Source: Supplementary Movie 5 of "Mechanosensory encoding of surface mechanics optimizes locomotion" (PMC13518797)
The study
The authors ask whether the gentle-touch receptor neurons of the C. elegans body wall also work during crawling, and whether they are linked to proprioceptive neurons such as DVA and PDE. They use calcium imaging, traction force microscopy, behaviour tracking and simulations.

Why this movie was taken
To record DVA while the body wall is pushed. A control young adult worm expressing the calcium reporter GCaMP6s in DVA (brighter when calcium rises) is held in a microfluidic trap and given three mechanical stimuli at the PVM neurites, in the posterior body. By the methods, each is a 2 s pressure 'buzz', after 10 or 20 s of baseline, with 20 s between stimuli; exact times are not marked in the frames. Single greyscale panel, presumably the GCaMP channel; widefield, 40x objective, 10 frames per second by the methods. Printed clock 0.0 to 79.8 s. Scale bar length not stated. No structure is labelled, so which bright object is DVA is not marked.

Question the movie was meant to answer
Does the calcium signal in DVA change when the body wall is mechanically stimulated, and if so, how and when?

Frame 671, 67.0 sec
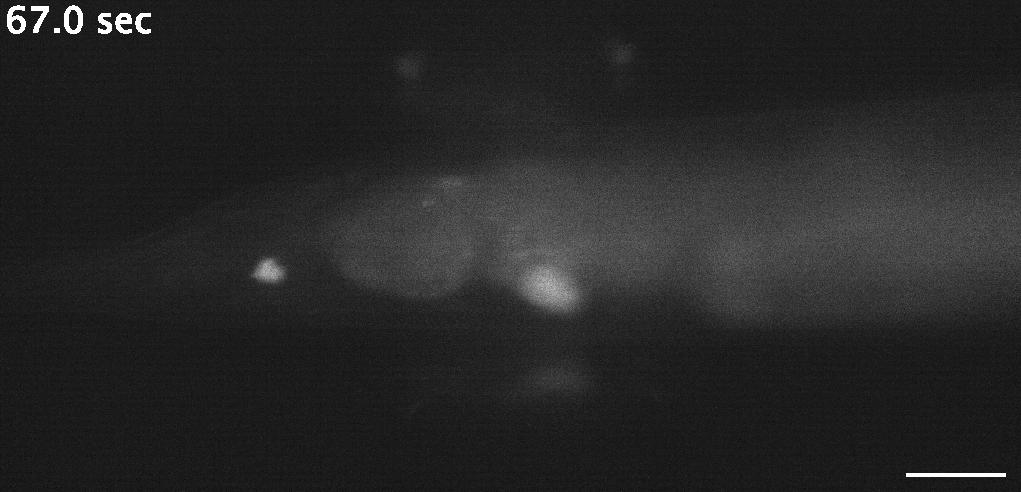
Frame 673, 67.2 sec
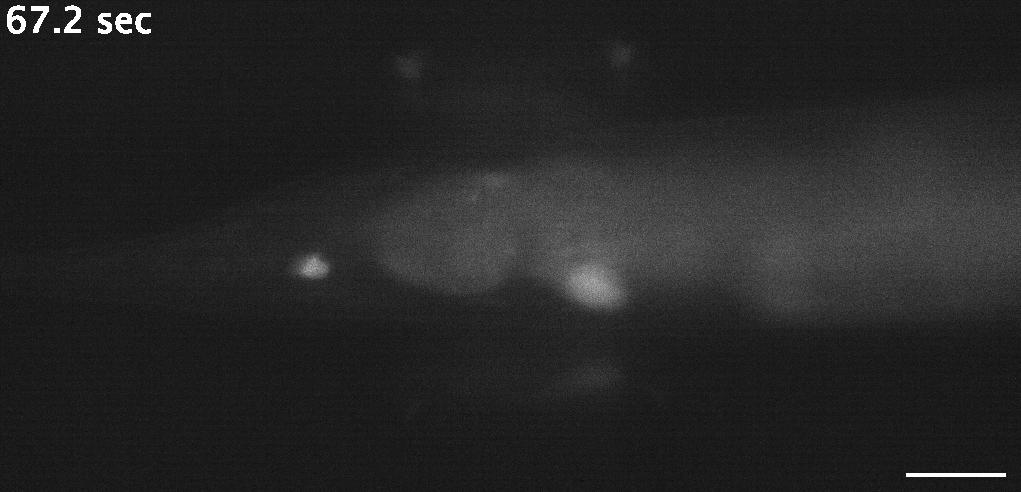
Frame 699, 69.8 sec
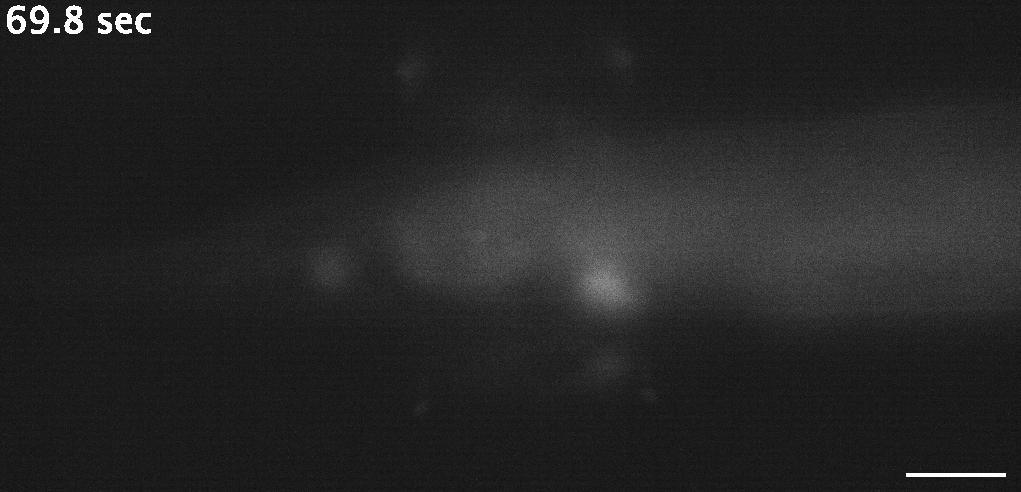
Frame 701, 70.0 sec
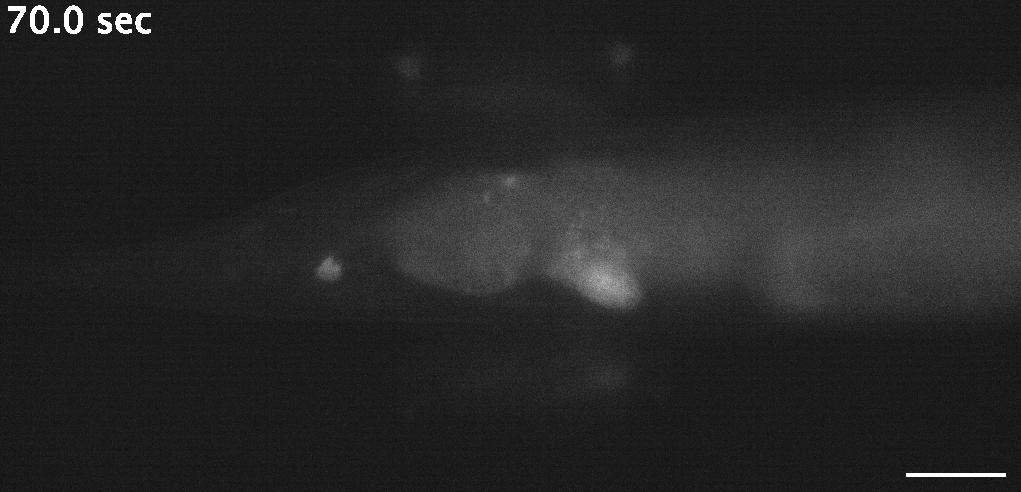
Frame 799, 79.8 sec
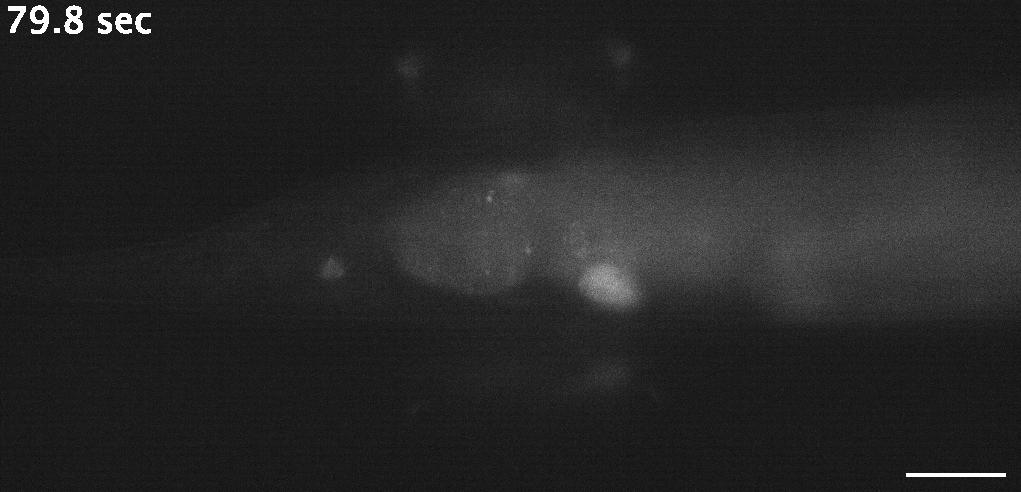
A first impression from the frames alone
After the third push DVA fails to switch back on and keeps falling to the end. Frames: the soma saturated again about 6 s and 5 s after the first two releases, but it is still dim 12.6 s after the third. In steady focus from about 71.6 s its signal roughly halves by 79.8 s, while the bright gut patch hardly changes. The late focal plane resembles that of about 16.8-18.2 s, when the unstimulated soma was clipped white, so defocus does not explain the low state. Because this plane differs from that of the earlier troughs, a lower floor than in trials 1 and 2 is less secure than the continuing fall. Inference: repeated touch may build up lasting inhibition, or DVA may have entered a stable off state. One trial cannot separate this from a spontaneous state change or from the focus disturbance at 69.4-71.6 s.

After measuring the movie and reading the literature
A touch-silenced worm neuron fails to recover once
In one worm, a posture-sensing neuron went dark after each of three pushes and brightened again within about 6 seconds after the first two, but after the third (1 of 3) it sank to a lower level and was still dark when the recording ended about 13 seconds later, for a reason this movie cannot show.

What is missing comes first. There is one DVA movie, one worm, no unpushed recording, no reference colour, and the main figure that plots this experiment (Fig. 4) could not be opened. The cause is therefore untested, and the claim covers 1 of 3 pushes.

DVA is a tail neuron that senses body bending. Here the presumed DVA sits in a bright, high-calcium state, and each 2 s push on the posterior body switches it off (3 of 3). After pushes 1 and 2 it was half recovered at +5.6 and +4.0 s from release and fully back by +8 s. After push 3 it read 0.15 of its earlier level at +8 s and 0.13 at +12.5 s. A slope test that finds both earlier recoveries finds none after push 3. The late decline levels off rather than continuing to the end.

Focus is the obvious worry, because the image plane swept through the worm at 69.4-71.6 s. A wide aperture gives trough values of 35.3k, 43.4k and 17.2k. I first took this measure to be almost immune to blur; a direct check shows it loses 26% in gross defocus. Correcting the last trough for that worst case gives about 23k, still clearly the lowest. Gut and body light changed by less than 1%, which argues against bleaching.

Two results weaken any biological story. Trials 1 and 3 run together until the disturbance starts, and part only afterwards, so an event at that moment may have kept DVA off, although the sweep looks like refocusing. And the bright state did not run down steadily: it was level before pushes 1 and 2 and lower only before push 3, after an unprompted dip at 59-61 s that was not a focus change.

A build-up of inhibition is poorly supported. Trial 2 recovered faster than trial 1, and the paper's averaged suppressed trace rises again after stimulus 3, though by eye more slowly than after stimulus 2; its labels seem swapped. Ordinary variability of a state-dependent neuron is my preferred reading, at about even odds.

The source paper, the nearest known work, says DVA often decreases and recovers within the interval, citing this movie, and its authors acknowledge variable DVA responses. What it leaves unsaid is that the cited example does not recover after its last push within the 12.8 s recorded. Searches found no matching report. This is a real single-trial event and no basis for a claim about memory of touch.

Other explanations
(b) The 69.4-71.6 s disturbance was a physiological event (contraction, posture change, extra stimulus) that re-inhibited DVA, or brighter/changed handling at that moment. About 22%, raised. For: trials 1 and 3 match until it begins, and part from each other only afterwards. Against: the soma moved a few pixels sideways while the plane swept both ways, to surface granules, which looks like refocusing.
(a) Accumulating inhibition from repeated touch. About 15%. For: failure on the last trial. Against: trial 2 recovered sooner and from a shallower trough than trial 1, and the averaged suppressed trace in Supp. Fig. 5a rises again after stimulus 3 without steadily lengthening recovery over stimuli 1-3 (by eye). One feature leans the other way: by eye that average recovers more slowly after stimulus 3 than after 2, though stimulus 1 is also slow.
(c) Optical artefact or bleaching. About 8%. Against: worst-case blur correction still leaves a lower floor, steady gut, recognisable outline. Part of the drop may be a plane effect.
(d) Damage or run-down from light or pressure. About 5%, untested. Push 3 moved the soma slightly more (-50.5, -54.5, -56.5 px).

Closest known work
PMC13518797 (source, passages opened) is the nearest: same neuron, stimulus and suppression, with variable responses; it states recovery within the interval. Left as new: one trial in which recovery did not come within 12.8 s. PMC3750945 (opened at passages on DVA and recovery): tap habituation review with DVA as an integrator; declining behavioural responses, not a persisting suppression. PMC4495980 (opened at DVA passages): DVA in arousal by genetics and ablation; no touch-evoked calcium drop in the passages returned. Abstract only: PMC4148232 (dopamine, DOP-1 and NLP-12 in DVA), PMC10632145 (head neuron atlas). The authors' 2021 Science Advances paper on curvature-dependent proprioceptors (cited) was searched for and not found; it may hold baseline DVA dynamics. All ten searches were used.

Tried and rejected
Bleaching (gut steady, two earlier full recoveries). Defocus as the whole cause (worst-case 26% loss does not close a 51% gap). Repeated frames (none). A build-up across trials (trial 2 recovered faster than trial 1). My own steady run-down of the high state (wide-aperture flux unchanged before push 2). My own claim that the wide aperture is nearly blur-proof (it loses 26%). Main Fig. 4 could not be opened.

